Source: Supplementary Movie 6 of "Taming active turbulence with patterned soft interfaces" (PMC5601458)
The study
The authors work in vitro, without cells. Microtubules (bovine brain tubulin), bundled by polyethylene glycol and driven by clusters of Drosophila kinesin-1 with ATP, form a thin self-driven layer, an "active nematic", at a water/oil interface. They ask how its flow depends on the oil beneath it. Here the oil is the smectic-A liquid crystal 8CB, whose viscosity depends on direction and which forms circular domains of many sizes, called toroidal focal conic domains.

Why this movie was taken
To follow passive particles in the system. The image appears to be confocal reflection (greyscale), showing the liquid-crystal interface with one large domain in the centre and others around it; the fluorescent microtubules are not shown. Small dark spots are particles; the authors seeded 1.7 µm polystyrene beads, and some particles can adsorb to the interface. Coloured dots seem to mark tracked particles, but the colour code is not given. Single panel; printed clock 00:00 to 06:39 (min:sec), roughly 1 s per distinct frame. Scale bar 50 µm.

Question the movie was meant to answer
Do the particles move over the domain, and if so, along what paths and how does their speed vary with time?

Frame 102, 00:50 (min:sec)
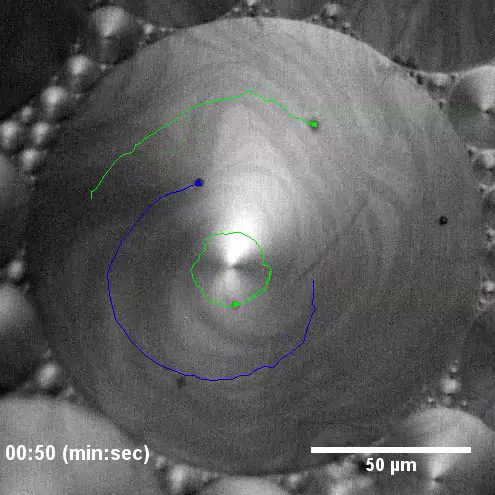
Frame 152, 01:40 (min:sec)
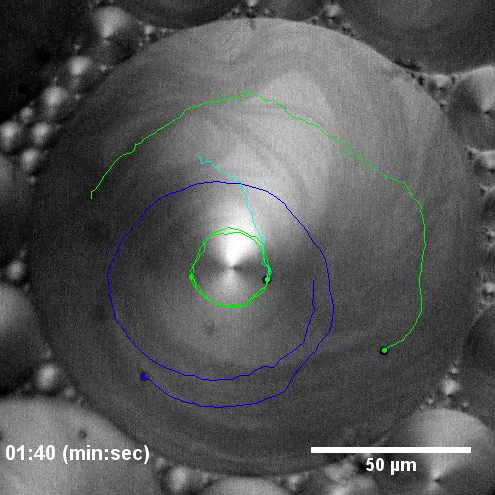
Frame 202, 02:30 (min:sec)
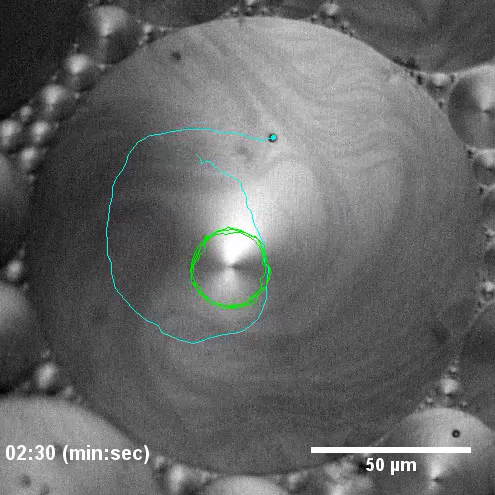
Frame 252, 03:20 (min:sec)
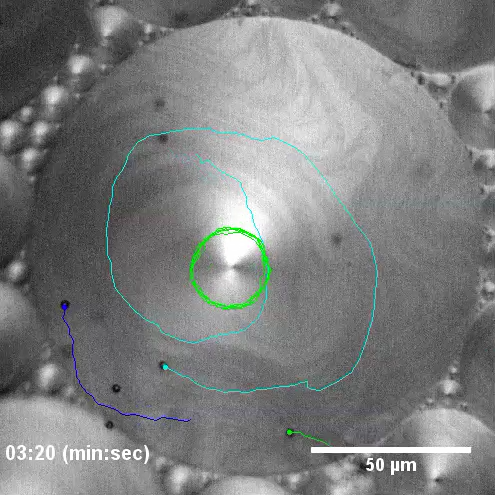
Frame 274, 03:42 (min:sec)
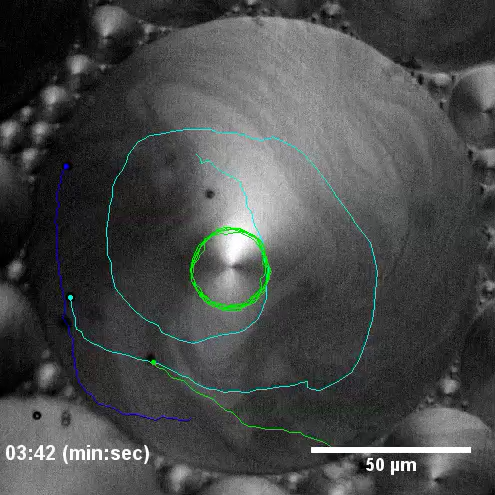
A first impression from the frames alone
The vortex pulses: ring-aligned and folded states alternate about every 70 s, and inner rotation speeds up and slows down with them. The bands wind into rings near 00:50, 02:00, 03:00, 04:20 and 05:27, and are most folded near 00:08, 01:15, 02:28, 03:30, 05:03 and 06:12. Inner bands and particles turn at about 10-12°/s late in most aligned phases and about 5-6°/s when folded. Bend instability of extending bundles is established for active nematics, but a domain-wide repeating cycle with a rotation readout behaves more like a relaxation oscillator than steady guided flow or uncorrelated turbulence. Intervals vary (about 60-95 s) and there are only five, so a strict period is not shown. The link to microtubule bundles is inferred.

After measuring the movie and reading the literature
Trapped active vortex pulses every 76 seconds
A whirlpool of motor-driven microtubules held over one liquid-crystal domain wound into rings and spun faster, then folded and slowed, five times in 400 seconds, which is the periodic break-up and rebuilding that the source paper itself reports.

First, what is missing. The tracer check covers one cycle of five, the centre of the domain could not be measured, and no movie tests the cause by changing activity. Microtubules and defects are not imaged here.

What is seen is clear. Over one large domain the bands wind into rings and fold again, five times in 400 s. Rotation peaks at 40, 118, 185, 261 and 352 s, at about 8-11 deg/s, and falls to about 3.4-4.8 deg/s between. Ring order peaks at 54, 122, 190, 255 and 329 s. The two correlate at 0.69. The recurrence, 74-80 s, is matched by at most 1 of 2000 runs of correlated noise. The reader's times hold, but fast rates of about 10 deg/s were reached in only two of five peaks, and rotation peaks before ring order in three cycles and after it in two.

The cycle recurs in the main domain of three of three other domain movies measured. In labelled microtubules, Movie 5 shows rings, a star-shaped buckle and rings again every 134 s or so, and Movie 2's largest domain does so every 31 s, each with faster turning when wound. Movie 4 recurs at about 40 s but its speed hardly follows order (r = 0.19). Smaller domains are weaker: only three of twelve clear, in both measures, the chance-level recurrence found in turbulence over plain oil, Movie 1.

The best explanation is the authors' own. Aligned bundles that extend themselves are unstable to bending; stress builds in the ring, is released by a burst of defects, and the ring recovers. For Movie 6 this is inferred from the labelled movies. 'Relaxation oscillator' remains a label: rotation rises slowly and falls faster in three of three complete cycles, but ring order does so in two of four.

The paper reports it. Fig. 5 shows break-up and recovery, Fig. 6 is headed 'Oscillations of the swirl speed', and the text cites Movie 6 for the speed modulation. The reader rediscovered a stated result.

One small remainder: the printed period, about 25 s, comes from a particle on a different, smaller domain, while Movie 6 cycles three times more slowly. Periods differ several-fold between samples, and Movie 5's four domains nearly share one. Movie 2's rotation disagrees with its order period in four of six domains, so whether size or preparation sets the pace is open. Periodic defect birth in confined active nematics is also known from hard-walled disks.

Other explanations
1. Flicker, drift or overlay artefact (2%). For: flicker is strong. Against: two differently built measures agree and Movies 2 and 5, without track overlays, show the cycle.
2. Chance recurrence of correlated turbulence (6%). For: only 5 cycles; turbulent regions of Movie 1 also gave weak recurrence (order up to 0.33, rotation up to 0.40). Against: Movie 6 gives 0.51 in both and passes surrogates; Movie 1 shows no mean ring order and speed-order r of 0 to 0.16 in 5 of 5 regions. Surrogates were run for Movie 6 only, and Movie 1 used a different annulus and smoothing.
3. Rotation falsely low when the pattern folds (sole cause of the speed signal 4%; partial contribution likely). Against: the adsorbed particle slows too, but that was tracked for 1 of 5 cycles; the paper's own particle speed falls nearly to zero in some cycles, on another domain (Fig. 6b).
4. Period set by domain size. For: 31 s at 52 um, 76 s at about 140 um, 134 s at 185 um across movies; in Movie 2 order periods drift from 23 s (28 um) to 31 s (52 um), 6 domains. Against: in Movie 5, 62-81 um domains give 104-138 s (3 of 3), near the large domain's 134 s. Not settled; neighbours may entrain one another. This concerns the period, not whether the cycle exists.

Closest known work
Nearest: PMC5601458, the source (opened): same phenomenon, mechanism and speed readout. Left over: the period in this domain (76 s against 25 s printed) and the direct order-rotation correlation.
PMC9637202 (opened in passages): active nematics in hard-walled disks; periodic plume oscillation in a 130 um corrugated disk, and a mention that Opathalage et al. saw a central pair of +1/2 defects periodically disturbed by nucleation. Same: periodic nucleation in a confined extensile nematic. Differs: hard walls, not an anisotropic oil. Opathalage itself was not read.
PMC5121334 and PMC5507919 (abstracts only): periodic defect oscillations on curved shells; different geometry.

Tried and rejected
Innermost annulus (r < 60 px): contaminated. Later tracking of the green and white tracers failed. Period proportional to domain diameter over speed: suggested between movies, not upheld within Movie 5, undecided in Movie 2. Rotation consistently leading order: 3 of 5 cycles only. Relaxation-oscillator asymmetry in ring order: 2 of 4 rises slower, 2 of 4 faster.

